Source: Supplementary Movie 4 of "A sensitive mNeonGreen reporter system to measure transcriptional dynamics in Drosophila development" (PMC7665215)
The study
The authors film living early Drosophila melanogaster embryos to measure when and where transcriptional enhancers are active, using two reporter systems: a fluorescent protein (mNeonGreen) and MS2-MCP labelling of RNA.

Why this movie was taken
It is the MS2-MCP recording of Bcd3, a synthetic enhancer with three binding sites for the maternal activator Bicoid. It drives a yellow reporter gene carrying 24 MS2 RNA loops through the DSCP promoter. Mothers (yw;Histone-RFP;MCP-GFP) supply MCP-GFP, which binds the loops; transcription sites would appear as bright spots over the background of unbound MCP-GFP. One panel, maximum intensity projection of confocal slices (15 planes, 1.3 µm apart, 63x objective), in false colours, most likely of MCP-GFP; no colour scale is given and display of Histone-RFP is not stated. The view is about 169 µm wide, probably of the anterior end. One stack per minute; printed clock from -30 to 72 min. In the paper, time zero is the onset of nuclear cycle 14. Scale bar 50 µm.

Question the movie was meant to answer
Is there a detectable MS2-MCP signal from the Bcd3 enhancer, and if so, where and when?

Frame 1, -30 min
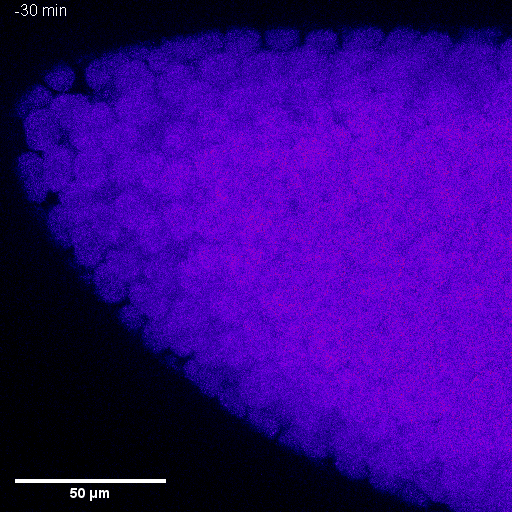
The embryo is still a syncytium: its nuclei share one cytoplasm and divide in near synchrony just beneath the surface, with no complete membranes between them. Maternal bicoid mRNA at the anterior pole is translated into a Bicoid protein gradient, and Bicoid enters the nuclei and activates target enhancers. Bcd3 reduces that input to three Bicoid sites. If they suffice to drive the DSCP promoter, polymerases on the yellow reporter will make RNAs carrying 24 MS2 loops, and maternal MCP-GFP will gather on them as one bright spot per active gene copy. Such spots would be expected mainly where Bicoid is high, and would vanish during each mitosis as transcription stops.

At 30 min before cycle 14, the embryo is probably around cycle 12, judging from typical cycle lengths. The surface bulges into rounded cytoplasmic buds roughly 10–13 µm across, each normally capping one nucleus, with clefts between them that show best at the pole and along the edges. MCP-GFP is diffuse through the buds and I see no discrete spots, so Bcd3 transcription is not detectable yet; weak activity could hide in this background. The stronger signal away from the edges probably reflects more cytoplasm in the projection, not enhancer activity.

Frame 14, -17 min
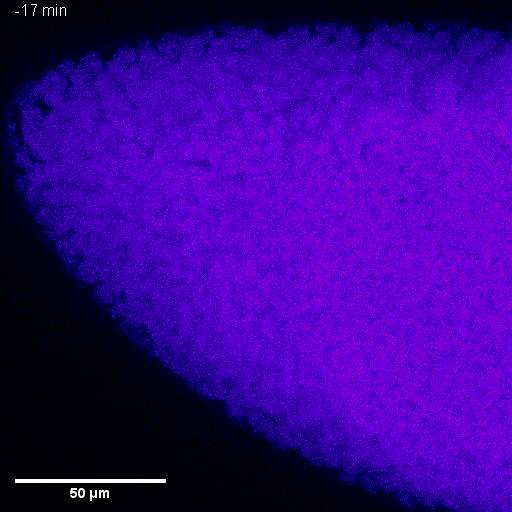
The embryo has probably completed one syncytial nuclear division and entered cycle 13. In fly embryos each nucleus organises an actin cap that pushes up a cytoplasmic bud in interphase; buds flatten as the cortex is remodelled for mitosis, then re-form over the daughter nuclei. The surface here follows that course: the large buds flatten between about -28 and -24 min, and new ones rise around the pole from -21 min, clear by -19 min. The new buds are about 8 µm across, roughly 0.7 times the earlier width, as expected if twice as many nuclei share the same cortex. This supports the earlier cycle 12 estimate, although nuclei and chromosomes are not resolved.

By -17 min the buds crowd together with narrow clefts between them, probably because the caps are spreading into contact.

MCP-GFP remains diffuse, with no discrete, persistent spots in either budding phase. Short interphases alone do not explain this: in the same study's MS2 movie of the strong Bicoid target enhancer *hb_ant*, about 80 bright spots are already present at a comparable stage before the cycle 13 buds form, and they return within minutes of the mitosis. Bcd3 transcription therefore seems much weaker than *hb_ant*'s, or absent, at this stage.

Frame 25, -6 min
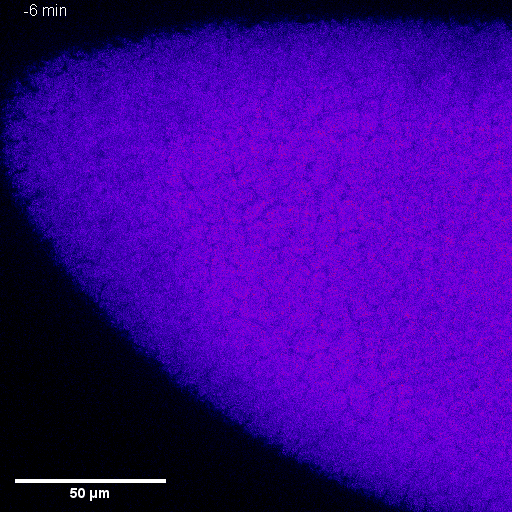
The embryo is probably finishing cycle 13 and approaching or entering the last synchronous syncytial mitosis. Until about -12 min the buds remain rounded, with open clefts around the pole. From -10 min they flatten against one another, and by -6 min the margin is much smoother. Over the face of the embryo, thin MCP-GFP-poor lines outline a mosaic of small domains from about -10 min. In other fly embryos, actin caps spread until they meet, and membrane folds in between them as temporary furrows that keep neighbouring spindles apart; these lines are probably such furrows, though neither membrane nor spindles are labelled. The previous flattening came about 18 min earlier, a plausible length for cycle 13.

MCP-GFP still forms no discrete spot that lasts from one minute to the next; the brightest specks look like pixel noise. In the companion *hb_ant* movie about 130 to 145 spots are visible in cycle 13 and disappear at mitosis, and in other embryos synthetic promoters with six Bicoid sites light nearly all anterior nuclei in this cycle (PMC8975551). Bcd3, with three sites, is therefore probably weak or inactive here, although output below the background remains possible.

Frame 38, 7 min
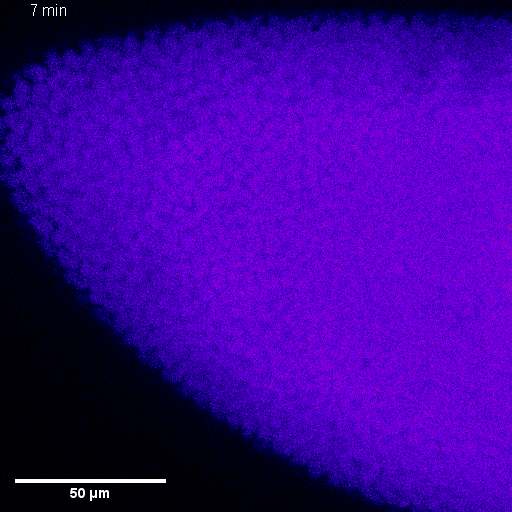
The embryo has probably finished its last synchronous syncytial division and entered cycle 14, as the paper's clock implies. New buds rise at the pole by -4 min and along both flanks by about 0 min. This order would fit a mitotic wave starting at the pole, as is known in other fly embryos (PMC3616919). The MCP-GFP-poor lines fade between about 0 and 3 min, as expected if temporary furrows retract after mitosis. By 7 min, rounded units about 6–7 µm apart pack the anterior surface, closer than the roughly 8 µm of cycle 13, which fits another increase in nuclear number. Cellularisation normally begins now, but its membranes are not resolved.

One compact MCP-GFP spot, about 50 µm behind the pole, appears at 1 min, is bright at 2 and 3 min, fades at 4 min and is gone by 5 min, staying within about 3 µm throughout. Its persistence rules out pixel noise. It could be a brief Bcd3 transcription burst or a fluorescent particle; a single spot cannot tell these apart. In the companion *hb_ant* movie more than 200 spots light up at this stage, so Bcd3 shows at most one candidate nucleus where a strong Bicoid target is active in most.

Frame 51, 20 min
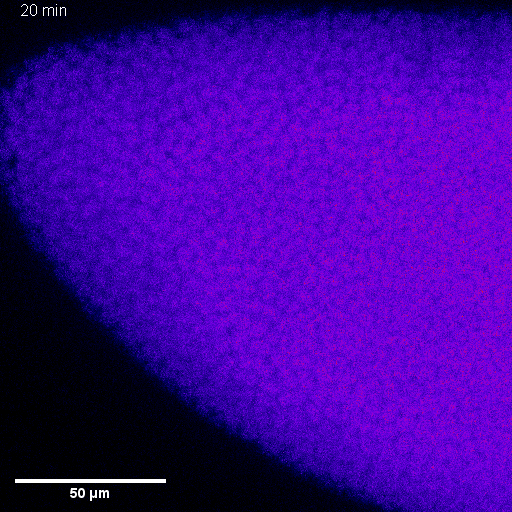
The embryo is now well into the long interphase of cycle 14, probably in the slow early phase of cellularisation. The cortical buds keep about the same spacing, roughly 6–7 µm, and no new set of smaller ones appears, so the nuclei have probably not divided again. The buds at the pole and flanks gradually become shallower, leaving a smoother margin by 20 min. In other fly embryos, the surface flattens at this stage as actin is rearranged and furrows begin to grow in between nuclei; neither is labelled here.

A mosaic of MCP-GFP-rich units with darker gaps gains contrast through the interval and shows clearly over the face from about 14 min. It probably reflects how free MCP-GFP is shared between nuclei and cytoplasm. In the companion *hb_ant* movie, transcription spots, which mark nuclei, tend to sit inside slightly richer units, so the units here are probably centred on nuclei, although no nuclear marker is visible.

The scattered brightest pixels do not form one compact, persistent spot per unit, and concentrate where background is highest, away from the pole. The *hb_ant* movie shows about 180 to 270 spots over these minutes, so Bcd3 output remains undetectable.

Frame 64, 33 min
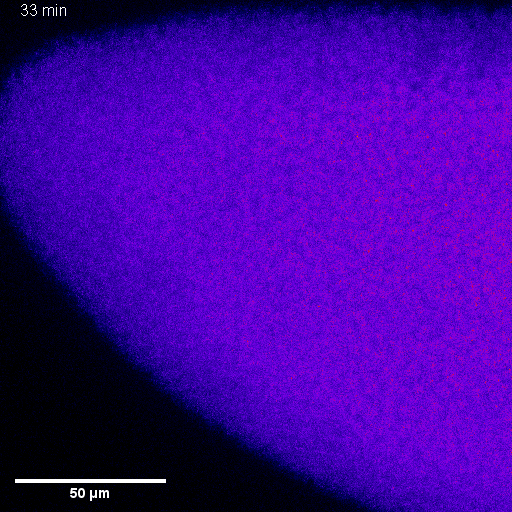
The embryo is probably passing through slow cellularisation towards its faster phase, in one uninterrupted cycle 14 interphase: no new buds rise and no further division is evident. The remaining bumps at the pole and flanks sink until the margin is nearly smooth by about 29 to 33 min. The mosaic of MCP-GFP-rich units fades first near the pole, largely lost there by about 26 to 29 min, but persists faintly over the face farther back. In other fly embryos, nuclei elongate and furrows deepen now. Flattening of the surface would remove the gaps between buds, and taller units viewed obliquely at the curved pole would blur together in the projection; neither nuclei nor membranes are resolved, so this is a guess.

MCP-GFP still gathers into no compact, repeated spots. The few bright specks change between frames and cluster where background is highest. Nuclear Bicoid is known to decline during cycle 14, so the best window for Bcd3 activation has probably been passing without detectable output.

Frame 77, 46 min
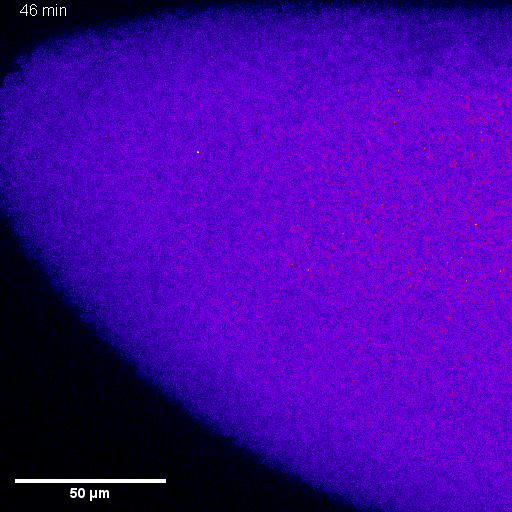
The embryo is probably in the faster, later phase of cellularisation, when furrows in other fly embryos deepen past the elongated nuclei to enclose them in tall cells. The mosaic of MCP-GFP-rich units, still faint farther back at 33 to 37 min, is nearly gone by 44 to 46 min, and the flanks stay smooth with no new buds. This extends the earlier loss near the pole and fits a levelled surface over a deepening cell layer, though falling contrast in the projection could also hide the mosaic.

Weak MCP-GFP dots become more compact and numerous from about 34 min, reaching roughly 40 per minute. About a fifth of them recur within 2 µm a minute later, some six times more than chance, and a few can be followed for 4 to 5 min, so they are not all pixel noise. Most lie more than 100 µm behind the pole. Nearer the pole, one speck appears at 45 min and is bright by 46 min. Their lifetimes would suit brief Bcd3 bursts, but Bicoid-driven activity should be earlier and strongest anteriorly: in the companion *hb_ant* movie the spots are already fading over these minutes. Small fluorescent particles, or background binding of MCP-GFP, remain at least as likely.

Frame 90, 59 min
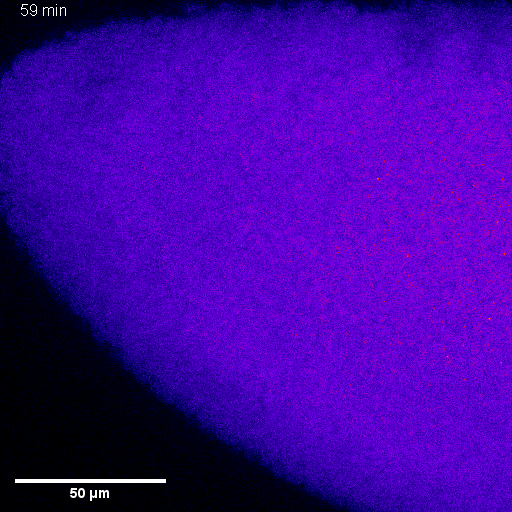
The embryo is probably completing cellularisation and nearing gastrulation. Small bumps, roughly a cell wide, reappear at the pole by about 49 to 51 min, spread along the nearby flank by about 53 to 57 min and ease by 59 min, so the smooth margin of the previous interval was temporary. In other fly embryos, newly enclosed cells often round their outer faces as furrows finish closing beneath them and tension shifts between neighbours. That is a better guess here than another division, since no set of smaller units follows. A faint notch sharpens in one flank, about 150 µm behind the pole, from about 58 min. It may be the first sign of folding, but no cleft is resolved yet.

The MCP-GFP speck near the pole is brightest at 46 to 47 min and gone by 49 min. Three others in the anterior region last about as long, at 49 to 51, 51 to 55 and 52 to 55 min, so they are real objects rather than noise. Farther back about 40 weaker dots per minute continue, about a fifth recurring, until they thin out from 57 min. These could be rare Bcd3 bursts or particles. They light only isolated cells, so Bcd3 shows no sustained or anterior-patterned activity.

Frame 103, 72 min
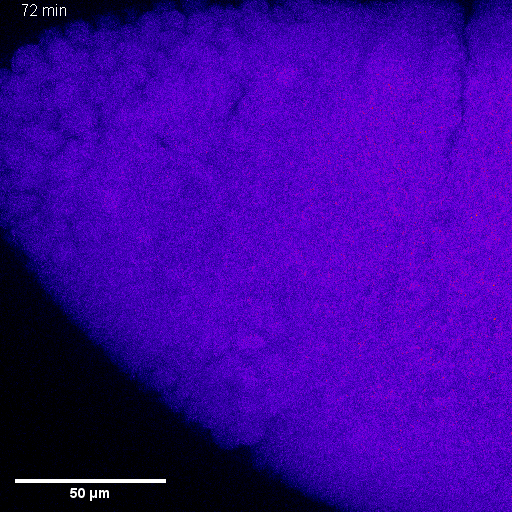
The embryo has begun gastrulation. A transverse cleft cuts in from one flank, a line about 25 µm long at 61 min and about 50 µm long by 72 min. It is probably the cephalic furrow, which forms as cells shorten and fold inward; its position, about 150 µm behind the pole, fits.

Near the pole, a cluster of cells rounds up by 62 min, just after the cleft appears, spreads by 64 to 66 min, and separates with open gaps by 68 min. The rounded cells sit about 10 µm apart, against 6–7 µm for the earlier units. A second patch bulges on the opposite flank from about 64 min. In other embryos, the phosphatase String (Cdc25) triggers cycle 14 mitosis in local domains at this stage; dividing cells round up and more than double their outer area (PMC12527948). These are probably such domains, though chromosomes are not resolved.

The weak MCP-GFP dots fall to about 18 per minute and few now recur. Across the movie Bcd3 gives only sparse, brief dots, with no pattern that marks them as its transcription. It is probably weak rather than silent: in the companion mNeonGreen movie the same enhancer produces a faint reporter signal that builds up on the dorsal anterior side during cycle 14. Three Bicoid sites may thus be enough for low output, but too few for MS2 spots to stand out.

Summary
Maternal Bicoid should enter anterior nuclei, bind Bcd3's three sites and activate the reporter through DSCP. MCP-GFP would then mark nascent RNA as one spot per active gene copy. Only sparse, brief dots appeared, but unbound MCP-GFP outlined normal-looking development. Cytoplasmic buds, each probably over one nucleus, were about 10–13 µm wide at -30 min (probably cycle 12). They flattened by -24 min and re-formed at about 8 µm by -19 min (cycle 13). Another flattening, with probable temporary furrows between nuclei, came at -10 to -6 min, and units 6–7 µm apart packed the surface by 7 min (cycle 14). Each narrowing fits an increase in nuclear number. The surface then smoothed by about 29–33 min, consistent with cellularisation, although membranes were unlabelled. Bumps returned at about 49–57 min. From about 59–61 min a transverse cleft, probably the cephalic furrow, cut inward, and from 62 min patches of cells rounded up, probably for local mitoses.

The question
The movie shows a few weak MCP-GFP dots but no signal that can be assigned securely to Bcd3. From -30 to 0 min no dot lasts from one minute to the next. One dot about 50 µm behind the pole lasts from 1 to 4 min, and four in the anterior region last 3 to 5 min each between 45 and 55 min. Farther back, up to about 40 weaker dots per minute appear from about 34 to 57 min; roughly a fifth recur a minute later, more than chance allows. They could be rare bursts, but most lie far from the pole and they peak when strong Bicoid-driven activity has faded, so particles or background are as likely. The companion *hb_ant* MS2 movie is a positive control: it shows spots by the cycle before the cycle 13 buds form, more than 250 early in cycle 14 and few by 49 min. Sensitivity is therefore good enough for a strong enhancer. The companion mNeonGreen movie of Bcd3 shows a weak signal building up on the dorsal anterior side in cycle 14, so the enhancer is probably weakly active rather than silent. The MS2 movie alone gives no reliable where and when. A line without the reporter, imaged the same way, would show how many dots are background.

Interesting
1. Buds re-formed at the pole before the flanks after both divisions, by -21 and then -19 min, and by -4 and then about 0 min. Syncytial mitoses are known to start at the poles in waves (PMC3616919); spreading Cdk1 activity could explain this. Moderately sure; view angle could bias the order. Histone-RFP imaging with a Cdk1 sensor would test it.

2. The smooth surface became bumpy again at about 49–57 min, before clear folding. Cells may be rounding as their bases close and surface tension changes, or some may be preparing for mitosis. The bumps are clear; the cause is a guess. Membrane, myosin and histone markers would separate these, as would seeing whether bumps persist in *string* mutants.

3. The cleft was a clear line at 61 min; cells near the pole rounded by 62 min and a patch on the opposite flank bulged from about 64 min. These are probably mitotic domains. In other embryos the cephalic furrow forms normally in *string* mutants that lack them, and it absorbs the compression their expanding cells create (PMC12527948). The furrow starting first fits that view. Fairly sure of mitosis; histone imaging would confirm it, and tracking the non-dividing cells between the domains and the cleft would show whether they are compressed.

